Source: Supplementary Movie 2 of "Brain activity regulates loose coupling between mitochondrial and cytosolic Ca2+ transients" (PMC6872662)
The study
The authors use two-photon imaging in the cortex of awake, head-fixed mice to record calcium in the mitochondria and in the cytosol of the same neurons, at rest and during brain activity.

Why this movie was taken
It shows cell bodies in layer 2/3 of the primary motor cortex, about 300 µm below the pia, in a wild-type mouse on a treadmill. AAVs express two calcium indicators, each brighter when calcium rises: mito-GCaMP6f in mitochondria (green, CaMKIIα promoter, for excitatory neurons) and jRGECO1a in the cytosol (red, synapsin-1 promoter). Panels, left to right: mito, cyto, merge. "RUN" at upper left marks when the mouse is running. White arrows were added by the authors to point out example events. The methods give 1 frame per second for layer 2/3 and 300-frame trials with running in frames 101-200; this file has 200 frames, and whether it is one frame per acquired image is not stated. No clock is printed. Scale bar 20 µm.

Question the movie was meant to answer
In which cell bodies, and when, does the signal change in each channel at rest and during running, and how do the two channels compare in the same cell?

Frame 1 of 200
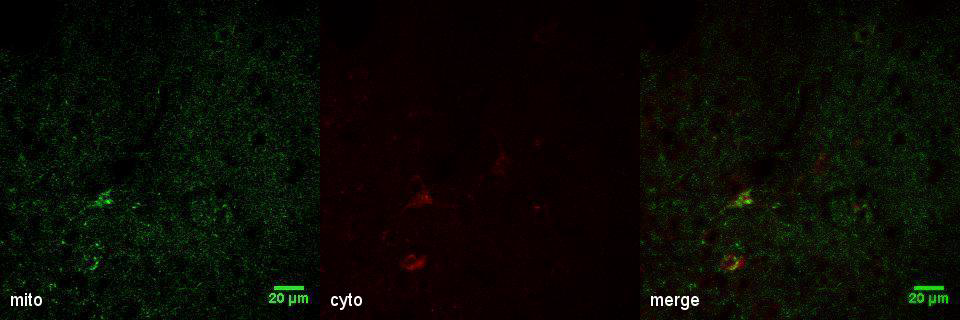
These are layer 2/3 neurons of the motor cortex in an awake mouse, mostly pyramidal cells where mito-GCaMP6f is expressed. When such a cell fires, voltage-gated channels admit calcium into the cytosol, and pumps and exchangers clear it, typically within a second or so. Mitochondria can take up some of it through the calcium uniporter, driven by their membrane potential. Uptake rises steeply with local calcium, and matrix calcium stimulates dehydrogenases that support ATP production. The experiment asks whether each cytosolic rise, at rest or during running, is passed on to the mitochondria of the same soma.

No RUN label is shown, so the mouse is at rest, and the network looks quiet: jRGECO1a is dim in nearly all somata. Two neighbouring cells stand out in both channels. One is pyramid-shaped, with jRGECO1a tapering into a process; the other has a cytosolic ring around a darker centre, probably the nucleus. Their mito-GCaMP6f signal is clumped, as expected for perinuclear mitochondria. A third soma with an ascending process shows faint jRGECO1a but little distinct mitochondrial signal, which could mean low matrix calcium or little mito-GCaMP6f. Brightness in a single frame mixes expression with calcium, so only changes over time can reveal activity.

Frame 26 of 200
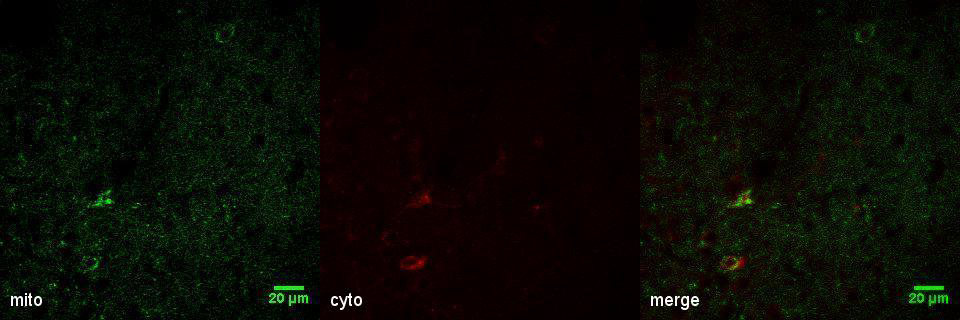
With the mouse still at rest (no RUN label), one neuron passes a cytosolic calcium rise to its mitochondria, which hold the calcium much longer. In the soma near the upper edge, barely visible at first, jRGECO1a jumps at frame 3, is strongest at 4 and reaches into a process, probably reflecting a spontaneous burst of spikes. It has lost about half its rise by frame 7 and is almost gone by 18. The mito-GCaMP6f ring around the nucleus brightens at frame 4, about one frame behind, and keeps most of the gain at frame 26. Uptake through the uniporter is probably fast, whereas release, mainly by sodium-calcium exchange, is slow and matrix phosphate buffers the load. Such retention could keep ATP production stimulated after firing stops.

The third soma with the ascending process shows two weaker jRGECO1a rises, at frames 7 and 13, without any mitochondrial response. Its calcium may have stayed below the uptake threshold, or it may lack mito-GCaMP6f. The two neighbouring bright cells show no clear transient.

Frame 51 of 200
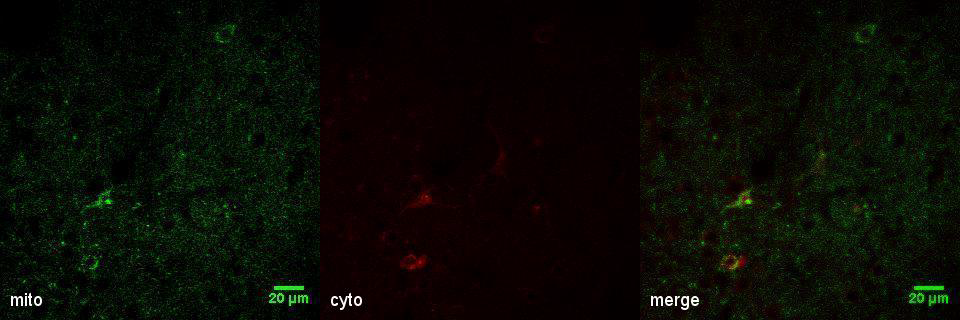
Still at rest, several neurons fire within a few frames of one another, and their mitochondria respond unequally. In the third soma jRGECO1a starts to rise at frame 28 and by 30 fills the soma, its ascending dendrite and its basal processes, probably reflecting a burst of spikes. Its mito-GCaMP6f, until now no brighter than the surrounding neuropil, climbs to about twice that level between 29 and 32 (authors' arrow at 30-32). The cytosol is near baseline by about frame 40, whereas the mitochondria still hold most of their gain at 51. This cell therefore does express mito-GCaMP6f, so the earlier idea that it might lack the sensor is unlikely. Its weaker rises at 7 and 13 more likely fell below the level needed for detectable uptake; in brain slices, pyramidal-cell mitochondria also take up little calcium until firing is fast enough (PMC9440007).

Another neuron, with a long ascending dendrite, flares in the cytosol from about 32 to 40, strongest at 34, without mitochondrial signal; low uptake or missing sensor could explain this. The upper-edge cell fires again at frame 35, about as strongly as at frame 4, but its already loaded ring gains only slightly. The two bright neighbours remain steady.

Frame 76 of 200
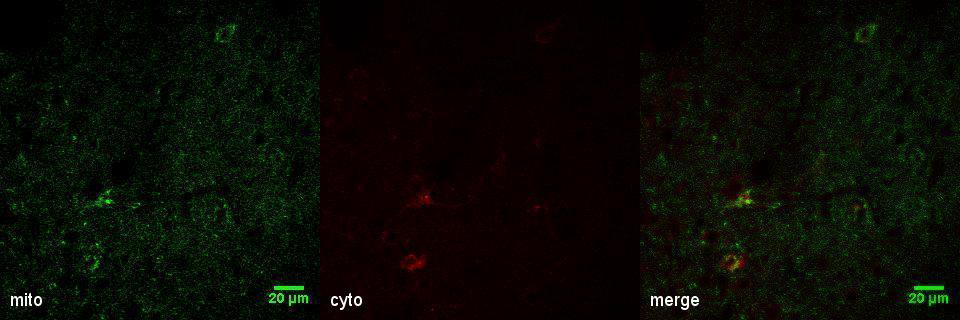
The mouse is still at rest (no RUN label), and mitochondria give up calcium only very slowly. In the third soma, the mito-GCaMP6f signal left from the burst near frame 30 declines gradually, but by frame 76 only about a third of the gain has gone, although the cytosol emptied within some 10 frames. Extrusion, probably through the sodium-calcium exchanger, therefore lags far behind cytosolic clearance; in brain slices, mitochondrial calcium of pyramidal neurons likewise recovers over minutes, against seconds in the cytosol (PMC9440007).

The upper-edge cell has a third spontaneous cytosolic burst, starting weakly at frame 63, jumping at 65 to about the height of its earlier two, and mostly gone by 72. Its mitochondrial ring becomes only slightly brighter and is still clear at 76. Similar bursts thus add less to a loaded matrix than the first one did, perhaps because net uptake falls as matrix calcium rises, but the sensor's response could also flatten. The two bright neighbours show no clear transient, so their steady signal may largely reflect high expression or resting calcium.

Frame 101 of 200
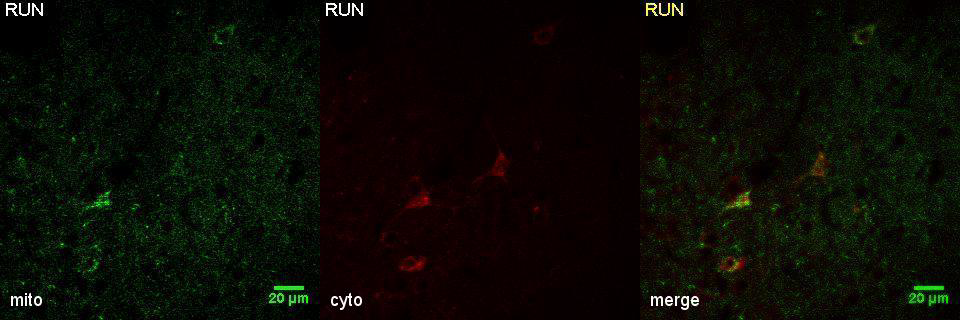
The animal starts running (RUN label from frame 100), and cytosolic calcium rises in two neurons in the next frame. At 101 jRGECO1a doubles in the third soma and its ascending dendrite and increases by nearly half in the pyramid-shaped neighbour. The upper-edge cell fires moderately too, but it starts at 98 and peaks at 99, just before the label, and is already declining at 101. Motor-related synaptic drive and arousal neuromodulators probably raise firing together, and movement preparation could recruit a cell slightly early; a small focus shift as the mouse starts moving could contribute at 101.

Mitochondria do not yet follow clearly. The third soma still carries part of its load from frame 30, with at most a small addition, and the upper-edge ring is no brighter than at rest. Before running, the third soma fired spontaneously: jRGECO1a rose weakly from frame 82, jumped at 86 and was nearly gone by 95. Its mitochondria gained little, if anything, from this burst, although one only slightly larger had loaded them strongly near frame 30. Uptake therefore depends on more than peak cytosolic calcium, perhaps on burst duration or on calcium already in the matrix.

Running onset close to frame 101 matches the protocol, suggesting roughly one second per frame and mitochondrial retention of tens of seconds.

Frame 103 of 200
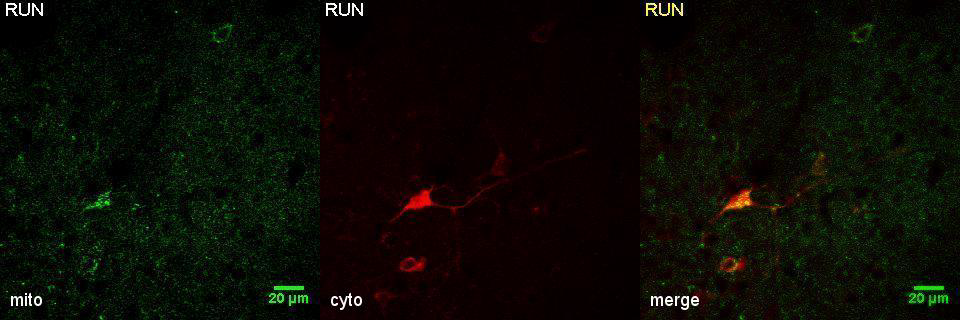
The pyramid-shaped neighbour, steady throughout rest, now produces a large cytosolic calcium rise three frames after running starts. Its jRGECO1a has risen only modestly by 101-102, then jumps about 2.5-fold at 103, filling the soma and revealing processes on both sides, including a long, branching one that passes close to the third soma. A burst of spikes spreading back into the dendrites, with calcium entering through voltage-gated channels, probably explains this. A focus shift is unlikely, because the cell's mitochondrial pattern stays nearly the same.

Its mito-GCaMP6f shows no clear step yet. Mitochondrial uptake may lag or be too small to detect over the already bright baseline. The jump also shows that this cell's steady jRGECO1a signal was not saturated.

Meanwhile, cytosolic calcium falls in the third soma and the upper-edge cell, without clear new mitochondrial loading. The ring-shaped neighbour brightens by about a third in the cytosol at 103, without a mitochondrial rise; this could be a weak response or tissue movement. Running thus recruits these neurons at different moments rather than holding them all active together.

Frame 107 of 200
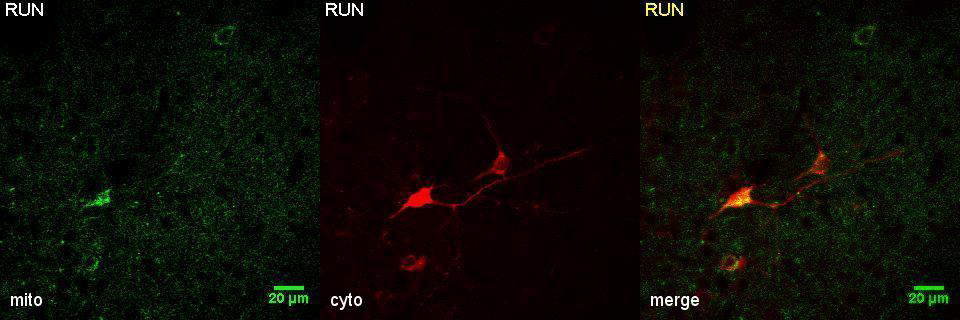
The pyramid-shaped neuron keeps its cytosolic calcium high through frame 107, and its mitochondria now appear to take some up. Its jRGECO1a stays intense in the soma and branching process for at least five frames. At about one frame per second, this outlasts a single brief burst, so continued firing is likely. Mito-GCaMP6f in the same soma goes from separate clumps at 103 to a somewhat fuller, brighter signal by 107, and the authors' arrow marks it in frames 104-106. The gain is modest over a bright baseline, and slight focus movement could add to it, but a lag behind the cytosol fits uptake that builds while calcium stays high.

The third soma stays dim through 106, then fires at 107: jRGECO1a jumps in its soma, ascending dendrite and a basal process within one frame. Its mitochondria show no distinct response yet. The upper-edge cell keeps its mitochondrial ring although its cytosol is nearly dark, so the load there still outlasts the cytosolic signal.

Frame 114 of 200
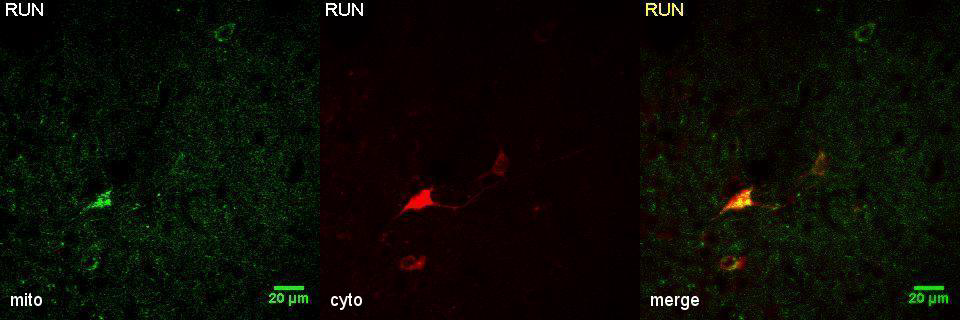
The pyramid-shaped neuron's mitochondria continue to fill while its cytosol begins to clear. Mito-GCaMP6f in this soma climbs on to about 109-110, reaching some 65% above its level at rest, six or seven frames after the cytosolic jump, and then holds through 114. Frames with little tissue displacement show the same gain, which supports real uptake over a passing focus shift. Its jRGECO1a is strongest at 109 and then eases by roughly a tenth in the soma, while the long branching process fades more, leaving mainly the stretch nearest the soma by 114. Thin dendrites have more membrane per volume, so pumps and exchangers probably empty them faster than the cell body, though part of the soma is near the top of the display range, which could hide some of its fall.

The third soma's burst decays gradually, its ascending dendrite fading before the soma, which is about half as bright by 114. Its mito-GCaMP6f, still about twice the neuropil level, is slightly brighter than just before running, so a little calcium may have been added to the load kept from frame 30. The upper-edge ring persists. The ring-shaped neighbour stays slightly brighter in the cytosol than at rest, mostly in a lobe beside the ring, without mitochondrial change.

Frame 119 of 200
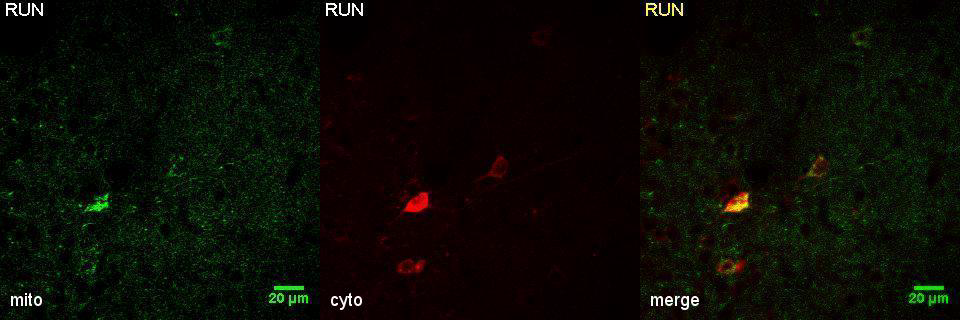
The pyramid-shaped neuron keeps both compartments loaded well into the run. Its soma jRGECO1a has eased by about a fifth from its peak at 109 but remains several-fold above rest at 119, some 16 frames after the jump, and mito-GCaMP6f stays bright and level. Sustained or repeated firing probably keeps refilling the cytosol, so continued uptake and slow release could both hold matrix calcium up. Its branching process fades almost completely, but the tissue is displaced by two to three micrometres at 118-119 and the outlines of this soma and the ring-shaped neighbour change, so a focus change probably contributes. The earlier reading of faster dendritic clearance is therefore less secure.

The upper-edge cell fires briefly: jRGECO1a rises at 116 and is mostly down by 119. Its mitochondrial ring gains no step, showing that a small cytosolic rise need not add detectable load. The third soma also fires again at 116, brightening by half, with its ascending dendrite faintly visible. Its mito-GCaMP6f does not increase with this burst; it turns into a clearer outline at 119 because the new plane cuts through the nucleus, so the sharper look is not evidence of uptake.

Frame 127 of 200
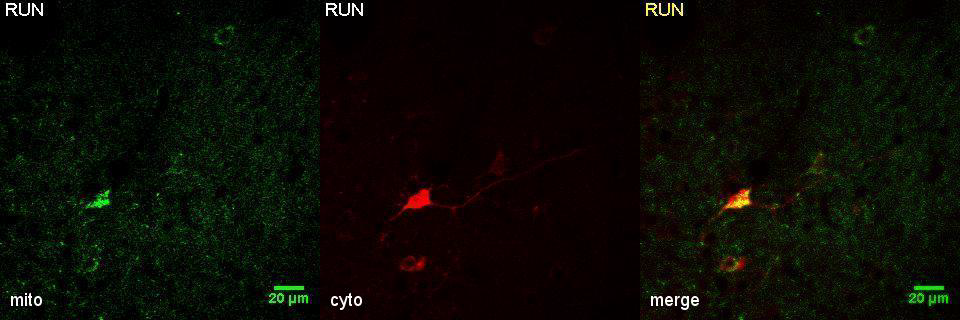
The pyramid-shaped neuron fires again in mid-run, refilling a cytosol that had begun to clear. From 119 to 125 its soma jRGECO1a falls by about a fifth, to roughly two thirds of its peak at 109, with a darker centre, probably the nucleus, showing by 122-126. At 127 the soma fills and the long branching process and the opposite one light up within one frame, probably from a new burst of spikes invading the dendrites. The tissue returns toward its resting position at 126-127, so focus may help reveal the nucleus before and the process after, but the ring-shaped neighbour's jRGECO1a barely changes. This favours repeated bursts over uniformly sustained firing.

Its mito-GCaMP6f stays bright throughout, with no distinct extra step at 127. Mitochondria thus hold their load across the partial cytosolic dip, as slow release would predict, and new uptake may lag.

The third soma's cytosolic calcium decays through 126, while its mitochondria keep a modest signal well above the neuropil and gain nothing further. The upper-edge ring persists over a dim cytosol.

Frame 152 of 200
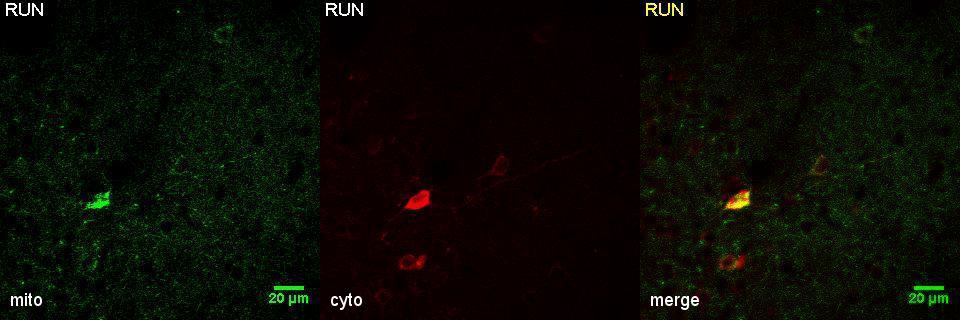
The pyramid-shaped neuron's mitochondria gain more calcium after its mid-run burst and hold it while the cytosol slowly clears. Its jRGECO1a stays high through about 134, with the branching process brightest at 131, then fades, the soma having lost about a quarter by 152, when a darker centre, probably the nucleus, reappears. A decline this slow suggests continued weaker firing rather than one burst.

Mito-GCaMP6f in this soma holds level until 130, then steps up between 131 and 133, about four frames after the cytosolic jump, and stays roughly a quarter brighter through 152. This settles the earlier doubt in favour of delayed extra uptake. Mitochondrial patches along the nearest stretch of the branching process, present since rest, are slightly brighter from 135 to 148, and the far stretch also becomes brighter than at rest while the tissue is near its resting position, hinting at dendritic loading. The near patches dim again at 149-152, when outlines shift, so focus could explain that.

The third soma has only a small cytosolic rise near 138; its mitochondria settle back to about their level before running, still above the neuropil. The upper-edge ring dims slightly and the ring-shaped neighbour remains steady, so strong new loading is specific to the highly active cell.

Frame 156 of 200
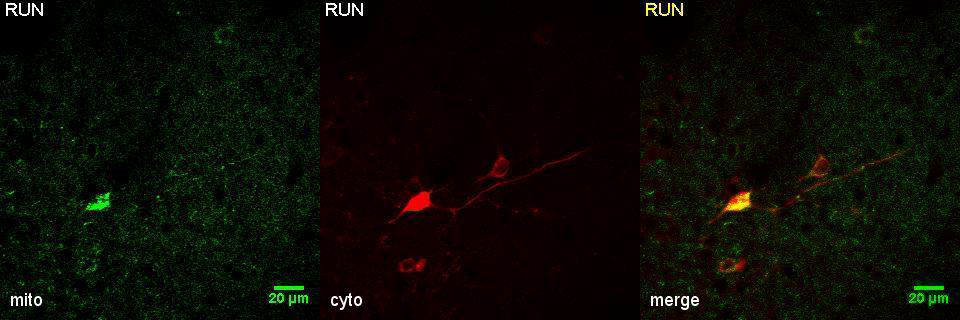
The pyramid-shaped neuron fires a third large burst of the run before its cytosol has cleared. Its branching process reappears faintly at 153; by 154 jRGECO1a fills the dark centre of the soma and lights the process along its length, and both remain bright through 156. This again favours repeated bursts, with calcium probably entering the dendrites as spikes invade them. The ring-shaped neighbour barely changes, so focus alone is an unlikely cause.

Its somatic mitochondria were still loaded and stay bright, with at most a slight filling-in by 156. Patchy mito-GCaMP6f also lines the far stretch of the process, visible from 153 while jRGECO1a there is still weak. These dendritic mitochondria may therefore have come back into focus carrying earlier calcium, rather than just taking it up.

The third soma fires slightly later: jRGECO1a rises at 155 and further at 156, reaching its ascending dendrite and basal process, without clear mitochondrial loading yet.

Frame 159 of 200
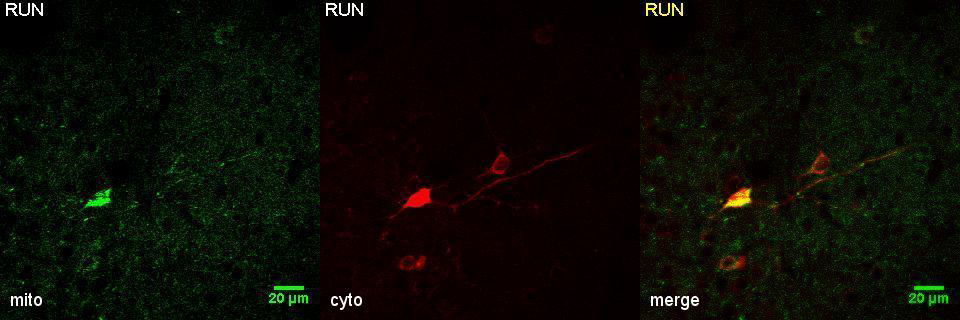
The pyramid-shaped neuron holds its cytosolic calcium high after the third burst, and its mitochondria now take up more. Its jRGECO1a still fills the soma and its long process stays bright through 159, about five frames after the jump. At roughly one frame per second, continued spiking probably keeps replacing what the pumps remove. Its somatic mito-GCaMP6f, barely changed while the burst began, rises by about a tenth between 156 and 158, again some four frames behind the cytosol. The third burst is thus followed by a delayed gain, as the first two were, which suggests that uptake builds up over seconds of raised calcium. Patches along the process also persist, which fits mitochondria holding calcium locally but does not by itself show fresh uptake.

The third soma peaks at 157, when its ascending dendrite lights up farthest from the cell body, probably as spikes invade it. By 159 the dendrite has faded but the soma has dimmed only slightly. Its mitochondria keep their old modest signal and gain nothing more from this rise. The ring-shaped neighbour is unchanged.

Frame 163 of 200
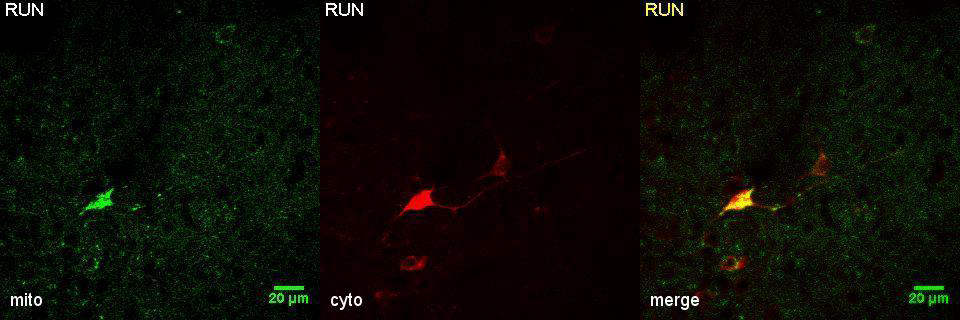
The pyramid-shaped neuron's mitochondria reach their fullest level so far while the signal in its long process recedes toward the soma. Somatic mito-GCaMP6f completes its third step and settles about 15% above its level before the burst, more than twice that at rest. Frames with little tissue displacement show the same increase, so focus alone is unlikely. The soma's jRGECO1a remains high some nine frames after the third burst, so continued spiking is likely, though part of it is near the top of the display and a partial fall could be hidden. The far stretch of the process fades steadily and is faint by 163, whereas the stretch nearest the soma stays visible. Dendritic pumps and exchangers are probably clearing calcium, but the near stretch also joins the soma more clearly from 160, so a focus change contributes.

Mitochondrial patches become distinct along the near stretch as those farther out fade, which fits different mitochondria entering focus better than uptake or release.

The third soma brightens once more at 160 and dims by 163, so it probably fired again; its mitochondria gain nothing further. The ring-shaped neighbour shows no clear transient, and the upper-edge mitochondrial ring persists through a slight cytosolic rise at 162.

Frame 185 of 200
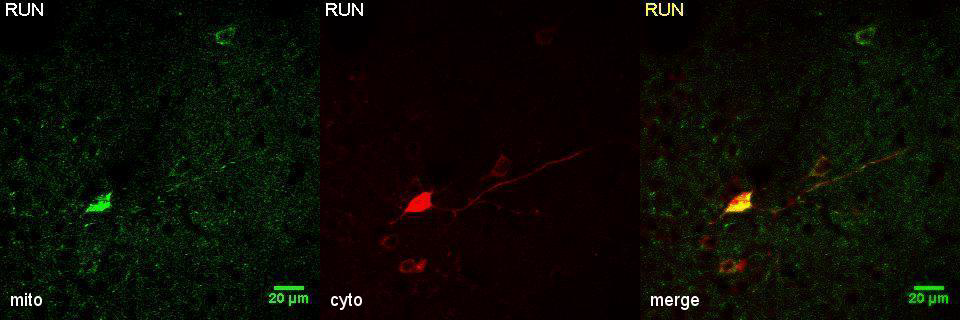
The upper-edge neuron passes its largest cytosolic calcium rise to its mitochondria, which keep most of the load after the cytosol clears. Its jRGECO1a jumps at 174 and peaks at 175, extending into a process. Its mito-GCaMP6f ring, still faint at 174, nearly doubles at 175 (authors' arrow at 175-178), about one frame later, is brightest near 179, and remains strong at 185, when the cytosol is nearly dark again. This burst is somewhat larger than those near frames 4, 35 and 65, yet the mitochondrial step is far bigger than the last two. The ring had dimmed gradually since about frame 70, consistent with slow release, though focus drift may contribute. A less loaded matrix, as well as stronger firing, could therefore explain the larger uptake.

The pyramid-shaped neuron's cytosol eases until 178, then its soma and long process brighten by 181, consistent with a fourth burst. Its somatic mitochondria stay loaded but take no further step, so their calcium or the sensor may be near a plateau. Mitochondrial patches also appear along the far process, but outlines shift at 185, so focus may contribute. The third soma fires moderately at 175-177 and again weakly at 184, without further mitochondrial loading.

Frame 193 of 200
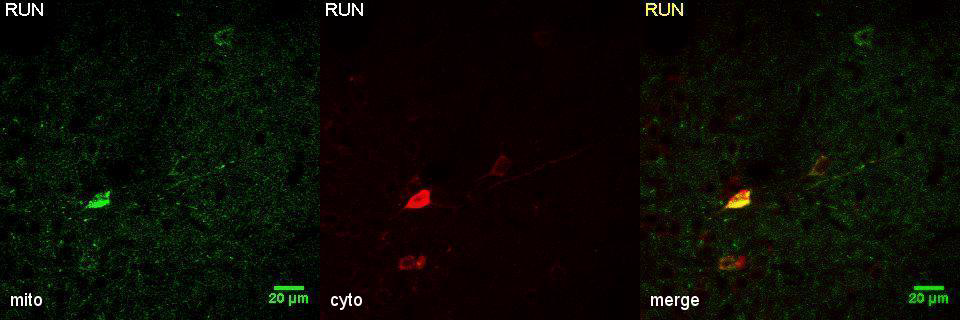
The pyramid-shaped neuron is clearing cytosolic calcium after its fourth burst, while its mitochondria, apparently including some in the process, keep theirs. Its jRGECO1a dims steadily along the long process and is barely visible there by 193; the soma remains intense, but its darker centre returns by 190-193. Somatic mito-GCaMP6f stays bright, dipping slightly while the tissue is displaced, so the dip need not be release. Mitochondrial patches along the far process remain distinct from 188 to 193 as the cytosol around them fades. Because that stretch evidently stays near focus, the fading there is probably real extrusion by pumps and exchangers, and the patches suggest local retention, although nearer branches also slip out of view.

The upper-edge ring persists over a nearly dark cytosol but looks somewhat fainter by 190-193, perhaps as slow release begins, though a slight focus shift could also dim it. A faint soma touching the pyramid-shaped cell brightens in the cytosol at 188, then dims, without distinct mitochondrial signal. The third soma has small cytosolic rises at 186 and 191, and its mitochondria hold their modest older load without a clear gain.

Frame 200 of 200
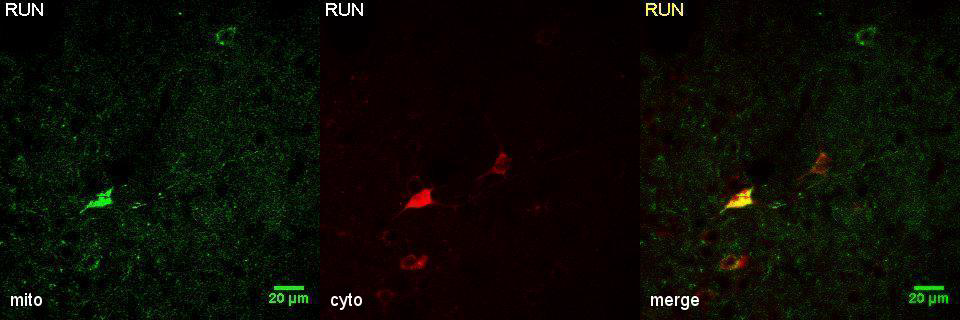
The third soma fires another short burst while the pyramid-shaped neuron's mitochondria stay loaded. In the third soma jRGECO1a doubles between 194 and 195, revealing the ascending dendrite and basal process, then declines through 200. The far mitochondrial patches stay in view at 195, so a focus change is unlikely to explain the jump. No clear mito-GCaMP6f gain follows, so any uptake was again too small to separate from the load kept since rest.

In the pyramid-shaped cell both compartments remain bright, somatic mito-GCaMP6f at about twice its resting level. Its outline changes at 197 as mitochondrial patches near the soma strengthen over those farther out, so its fuller look there is probably focus, not a fifth burst. With the tissue back near its resting position, the far stretch is still brighter in mito-GCaMP6f than before running, which favours real dendritic uptake over focus alone. The upper-edge ring is as distinct as at 193 but below its peak near 179, consistent with partial slow release.

The mouse is still running at the end, so clearance after running goes unseen. In this movie, cytosolic rises load mitochondria unequally, and matrix calcium outlasts them by tens of frames.

